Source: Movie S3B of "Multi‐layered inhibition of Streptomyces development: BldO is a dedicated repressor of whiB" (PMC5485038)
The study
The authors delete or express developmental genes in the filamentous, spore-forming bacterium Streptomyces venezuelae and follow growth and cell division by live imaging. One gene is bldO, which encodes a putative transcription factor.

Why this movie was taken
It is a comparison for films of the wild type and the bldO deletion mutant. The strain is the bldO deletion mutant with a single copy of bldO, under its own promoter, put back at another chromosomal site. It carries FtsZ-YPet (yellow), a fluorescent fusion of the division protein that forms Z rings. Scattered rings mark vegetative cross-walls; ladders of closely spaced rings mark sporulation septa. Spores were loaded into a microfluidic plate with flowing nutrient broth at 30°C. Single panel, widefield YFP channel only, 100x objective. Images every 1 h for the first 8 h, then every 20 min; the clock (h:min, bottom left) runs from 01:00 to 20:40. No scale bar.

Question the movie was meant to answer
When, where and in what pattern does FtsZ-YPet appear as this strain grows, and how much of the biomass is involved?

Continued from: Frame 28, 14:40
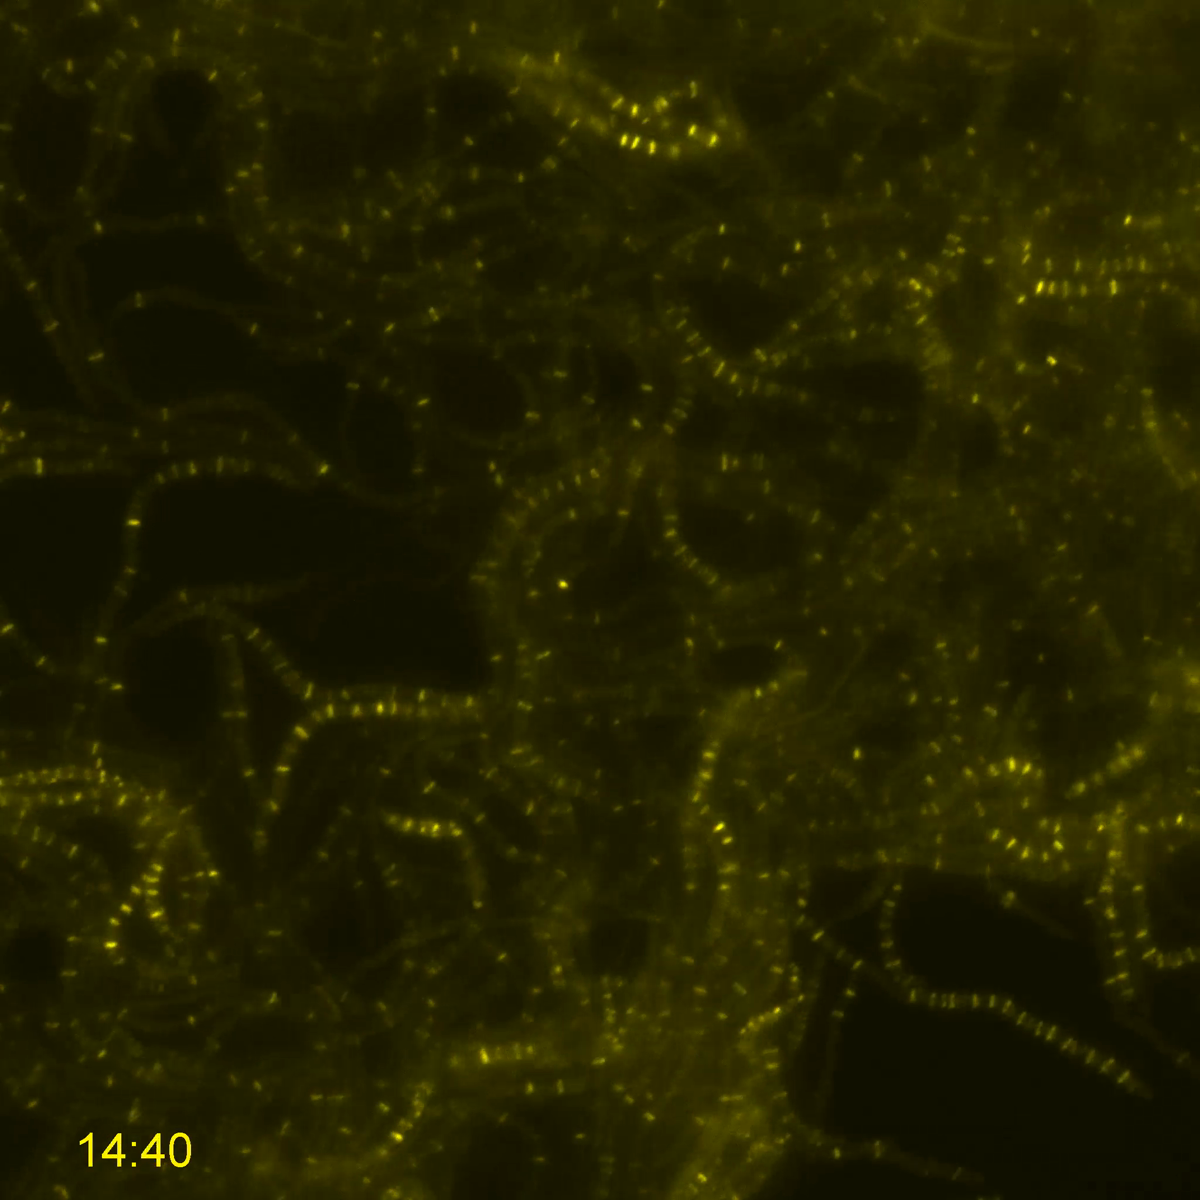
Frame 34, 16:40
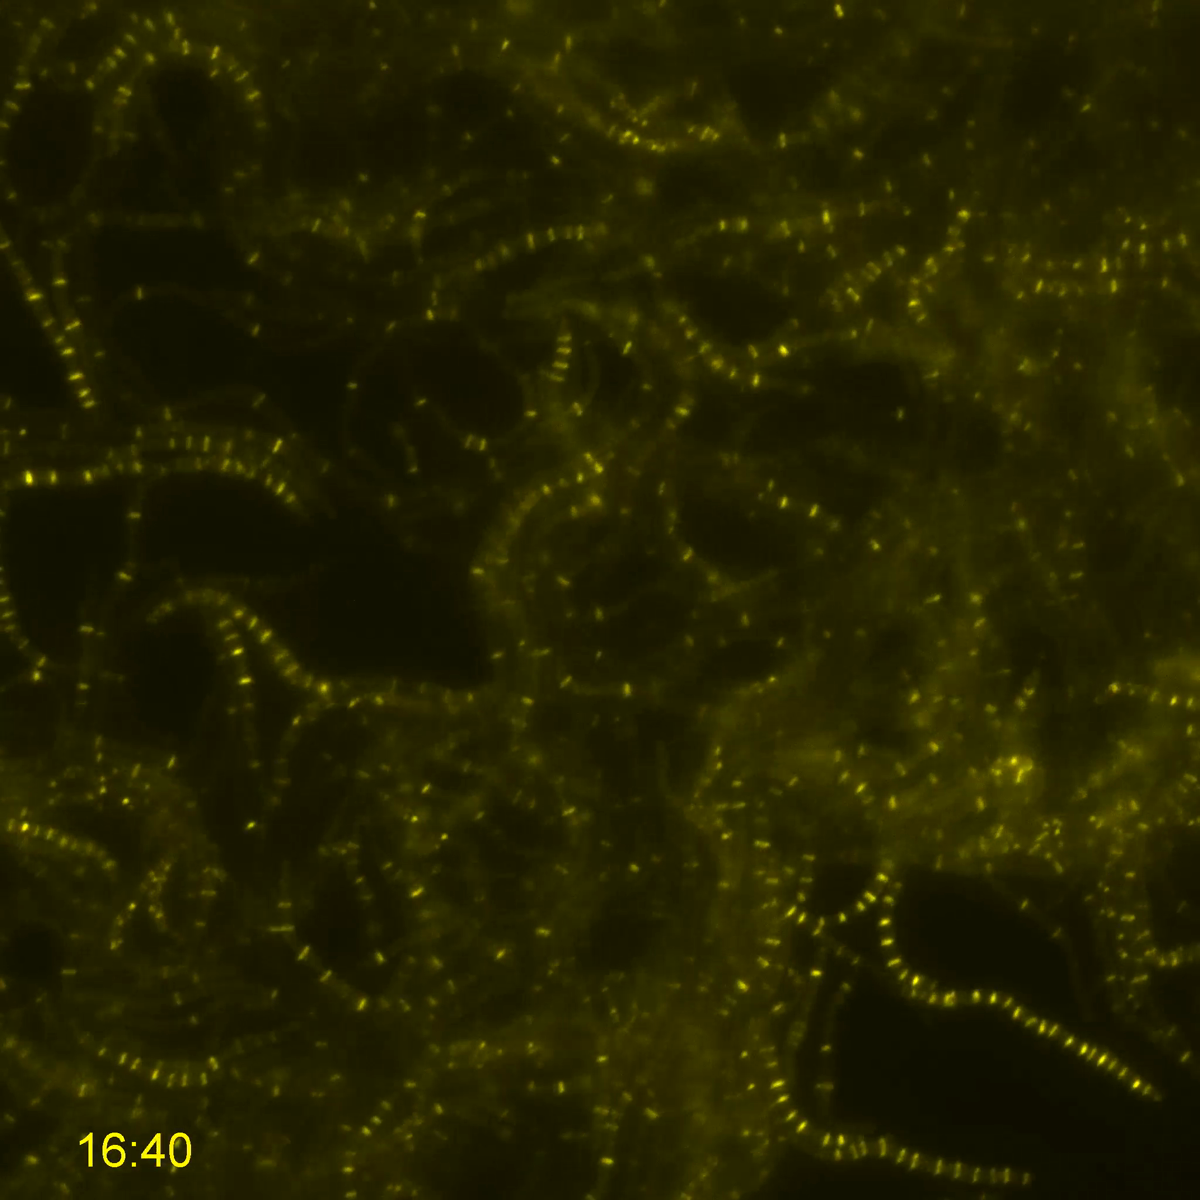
The complemented strain keeps sporulating in staggered fashion, with new hyphae entering septation as earlier ones finish. In the pioneer hypha of the lower-right gap, the rings brighten into a strong, regular ladder by 15:40, probably as more FtsZ is recruited into rings already in place, and the ladder is still bright at 16:40. Its tip stops by about 15:20, but the paired transmitted-light film shows it has reached a pillar, so this halt need not mean that division ended growth.

The hypha below it, with only a few bars at 14:40, fills with rings from about 16:00 while its tip slows steadily to a near halt without visibly touching a pillar; this is better evidence that growth gives way to division. New ladders also mature in left-hand hyphae by 16:00 and in the upper-left arch by 16:40. At centre-left, the apparent fork is formed by separate hyphae lying side by side along the horizontal stem: rings fade in the lower one, which bends down, as they brighten in the upper one, which forms the arch. Even touching neighbours are out of step.

The older curled ladders are now largely gone, and transmitted light shows rounded, spore-like cells there, so their septa have probably closed. Ladders involve much of the visible edge mycelium, but many hyphae in the dense mat still show only scattered rings.

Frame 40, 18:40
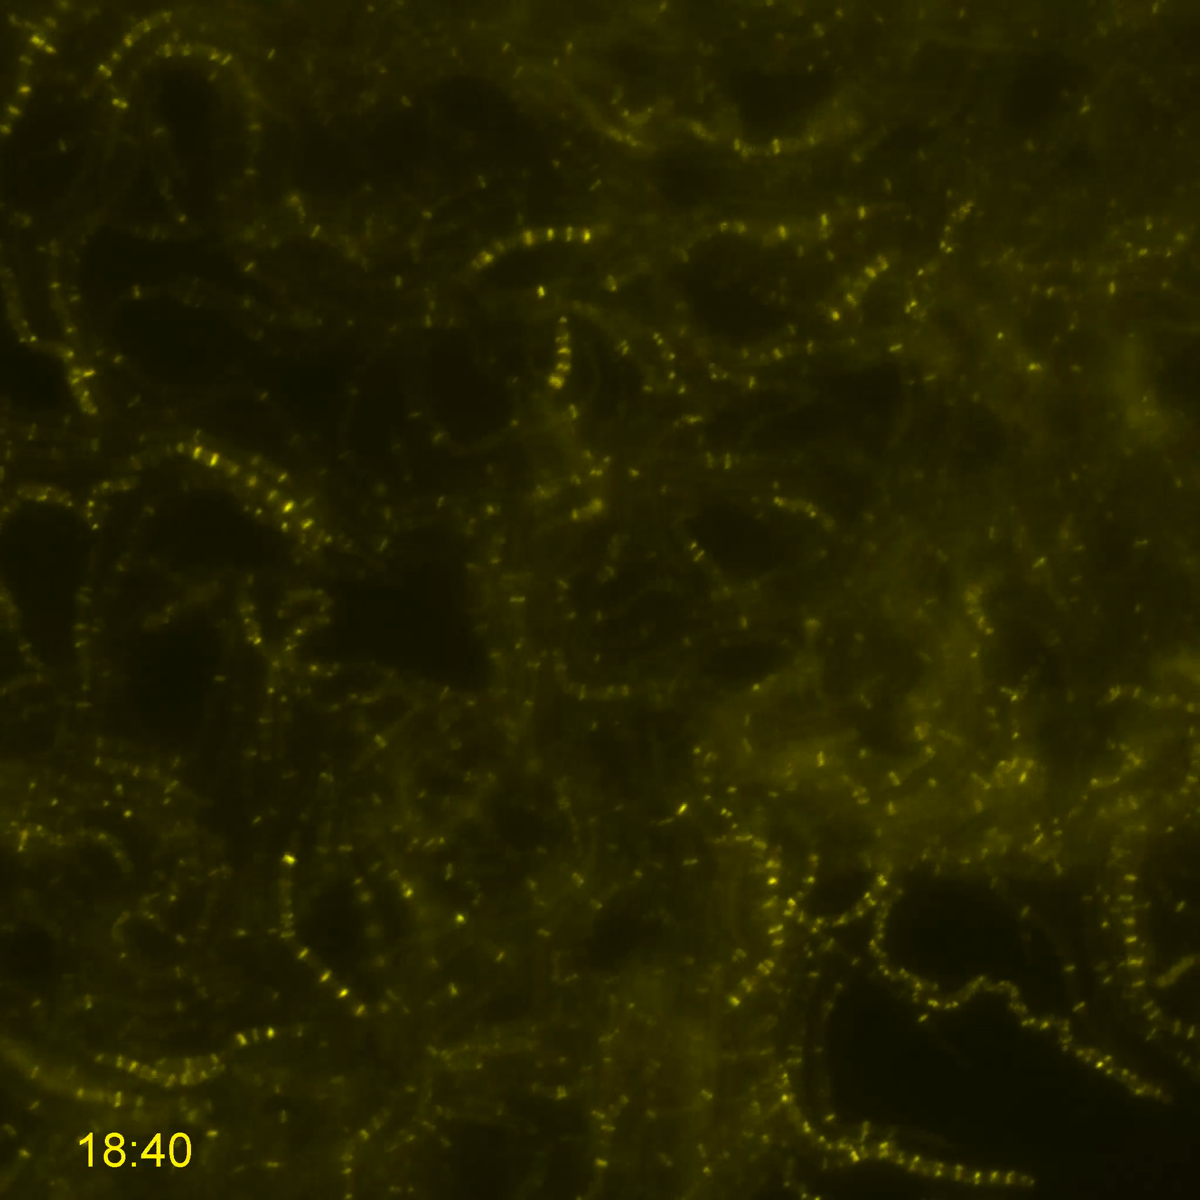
More sporogenic hyphae in the complemented strain are moving from septation to spore separation, while later ones still assemble rings. The pioneer hypha in the lower-right gap holds its ladder until about 17:20. Its bars then shrink to dots and dim from 17:40, as expected if rings contract and FtsZ leaves them, and the hypha kinks by 18:20 into a zigzag, after a ladder of about three hours. The arch at centre-left kinks from about 18:00 and is folded into pieces by 18:20-18:40. A left-hand hypha bows and loses its ladder from 17:40.

Finished septa have probably divided a stiff tube into spores that pivot at their joints. The paired transmitted-light film supports this: it shows short, angled segments in the zigzag and beaded chains at the fork and in the older curled hyphae. The pioneer's tip remains lodged against a pillar, so pushing from its base or spore enlargement could add to the folding.

Septation continues elsewhere: the left-hand arch above the fork sharpens from 18:00, a hypha below the fork carries a ladder from about 17:20, and short central ladders brighten. In the dense mat, bright rings are fewer, probably because division is winding down, though haze or bleaching may contribute; most hyphae there still look unsegmented in transmitted light.

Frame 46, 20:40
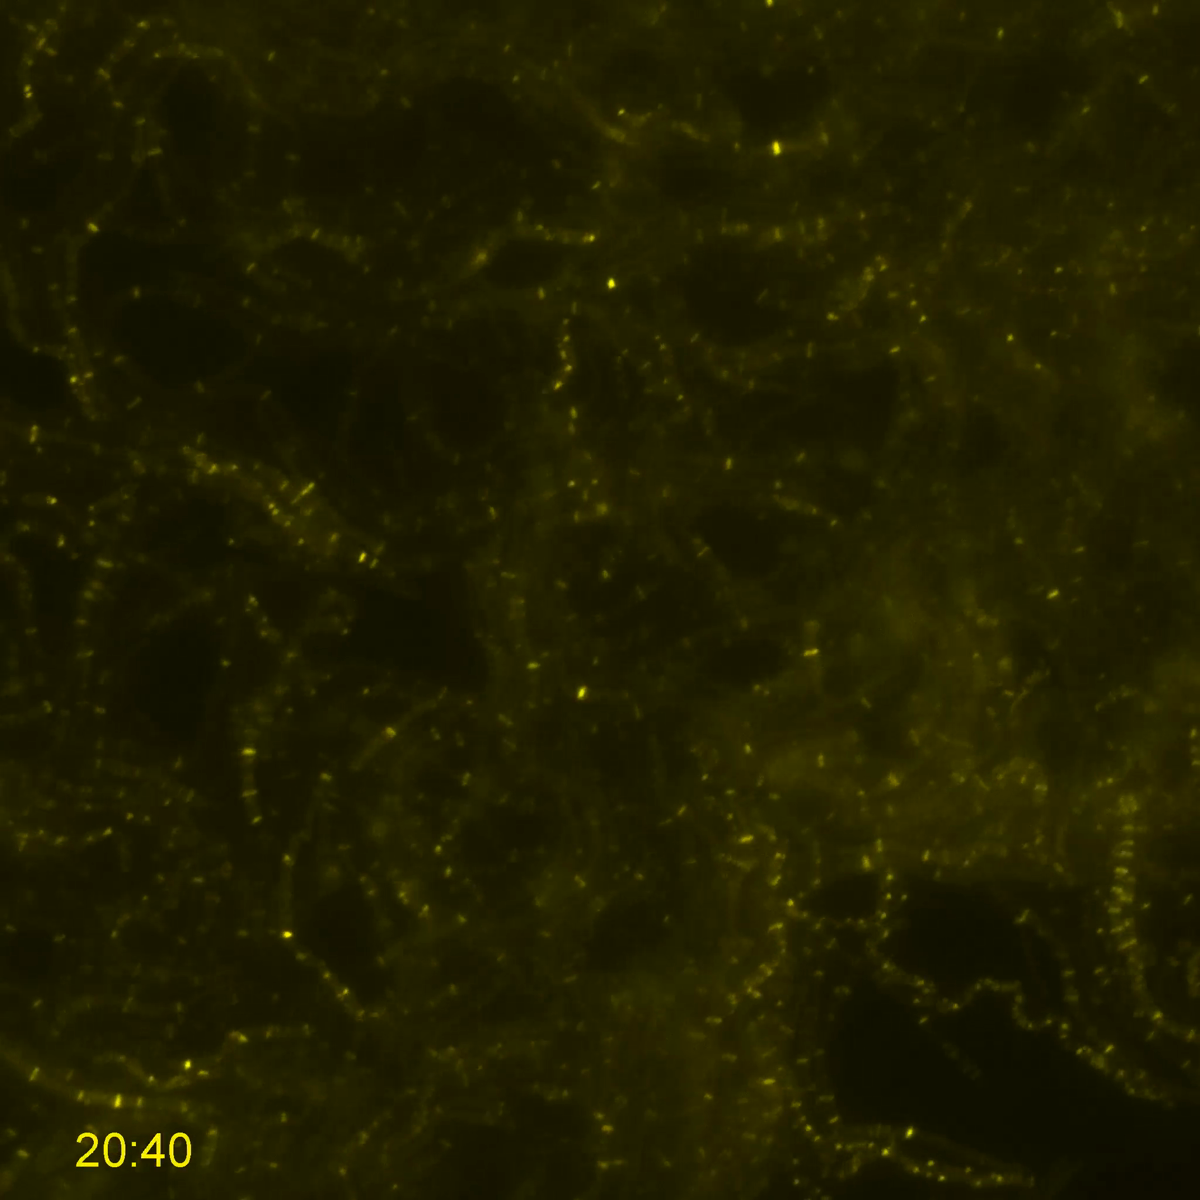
Sporulation septation is winding down across the complemented strain, as FtsZ-YPet ladders come apart faster than new ones form. The central upper ladder stays crisp until about 19:20, then fades by 20:00, and the lower-left ladder also breaks into sparse bars. FtsZ is probably leaving finished septa, although bleaching may add to the general dimming. The ladder above the fork loosens into jumbled bars by 20:20, where the paired transmitted-light film shows small, displaced spore-like cells by 20:40. The zigzag pioneer holds its shape while dimming, but a branch from its ladder-free basal part still lengthens slowly, so vegetative growth persists beside spores.

A late hypha at the right edge still sharpens its ladder by 20:20-20:40, and a short row of rings appears in a hypha just below the fork. A few intense single foci appear from 19:20 and persist; they may be late rings, residual FtsZ or aggregates.

Overall, solitary rings came first, then staggered ladders from about 12 h, never filling all visible hyphae at once; in transmitted light most of the mat is still unsegmented. In the companion films the wild type likewise shows scattered ladders by 13:00, whereas the bldO mutant fills most hyphae with them by 9:00. One copy of bldO therefore appears to restore late, localised sporulation.

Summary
The complemented strain grows by tip extension and branching, and its FtsZ-YPet works first in cross-walls, then in sporulation septa. Spores at 1 h carried only a few foci, which weakened as they swelled. By 7 h germ tubes had branched and FtsZ formed isolated bars in older segments, behind dim tips. These rings multiplied with the mycelium (several dozen by 9:40, well over a hundred by 11:20). Some condensed from two or more faint bars; many brightened and dimmed, but some stayed for hours.

From about 11:40-12:00, many rings assembled together along scattered hyphae as regular ladders, probably because the sporulation programme raised FtsZ. Solitary rings and extending tips persisted beside them. New ladders kept appearing as older ones faded, each lasting roughly two to three hours or more. They were most widespread around 14:40-16:40. Finished hyphae kinked one by one, the first by 14:20 and others from about 17:40, and the paired transmitted-light film shows segments and rounded, spore-like cells there. By 20:40 most ladders had faded to dim dots, though a few late ones remained.

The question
The movie answers when, where and in what pattern clearly. Solitary, widely spaced rings appear by 7 h in older segments and spread to branches (9:40). Clear ladders begin around 12 h in a few hyphae (12:40), spread asynchronously, sometimes almost to the tip (14:40), and largely disperse by 20:40.

It answers how much biomass is involved only partly. Ladders occupy a small minority at 12:40 and much of the visible edge mycelium by 16:40, but never all hyphae at once. Haze hides the cumulative fraction, but transmitted light still shows mostly unsegmented hyphae in the mat at 20:40. In the companion films, wild-type ladders are clear in a few hyphae by 13:00, while mutant ladders fill most hyphae by 9:00, when the complemented strain has only solitary rings. Timing and extent therefore look restored, though each strain is one film and germination times differ.

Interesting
1. The pioneer hypha's outer part forms a ladder by 14:40, while its basal part keeps solitary rings and sends out a branch that is still lengthening at 20:40. Cross-wall compartments may commit separately; in other *S. venezuelae* work, ladders form in the tip compartment (PMC7968930). The contrast is clear, its cause a guess. A sporulation-promoter reporter with a membrane dye would show whether switching stops at cross-walls.

2. The pioneer's tip keeps advancing while its rings assemble, and stops only as it reaches a pillar; the hypha below slows as its ladder fills (16:40) without visibly touching one. Growth arrest and ring assembly may therefore overlap in time. I am moderately sure, from two hyphae. Tracking tips with DivIVA away from pillars would test the order.

3. The pioneer becomes a zigzag by 18:20 with its tip against a pillar. Folding between nearly fixed ends suggests extra length, from spore enlargement or pushing from its base, as well as flexible joints. The shape change is clear, the cause uncertain. A wall label with flow paused, in a hypha with a free tip, could separate these.

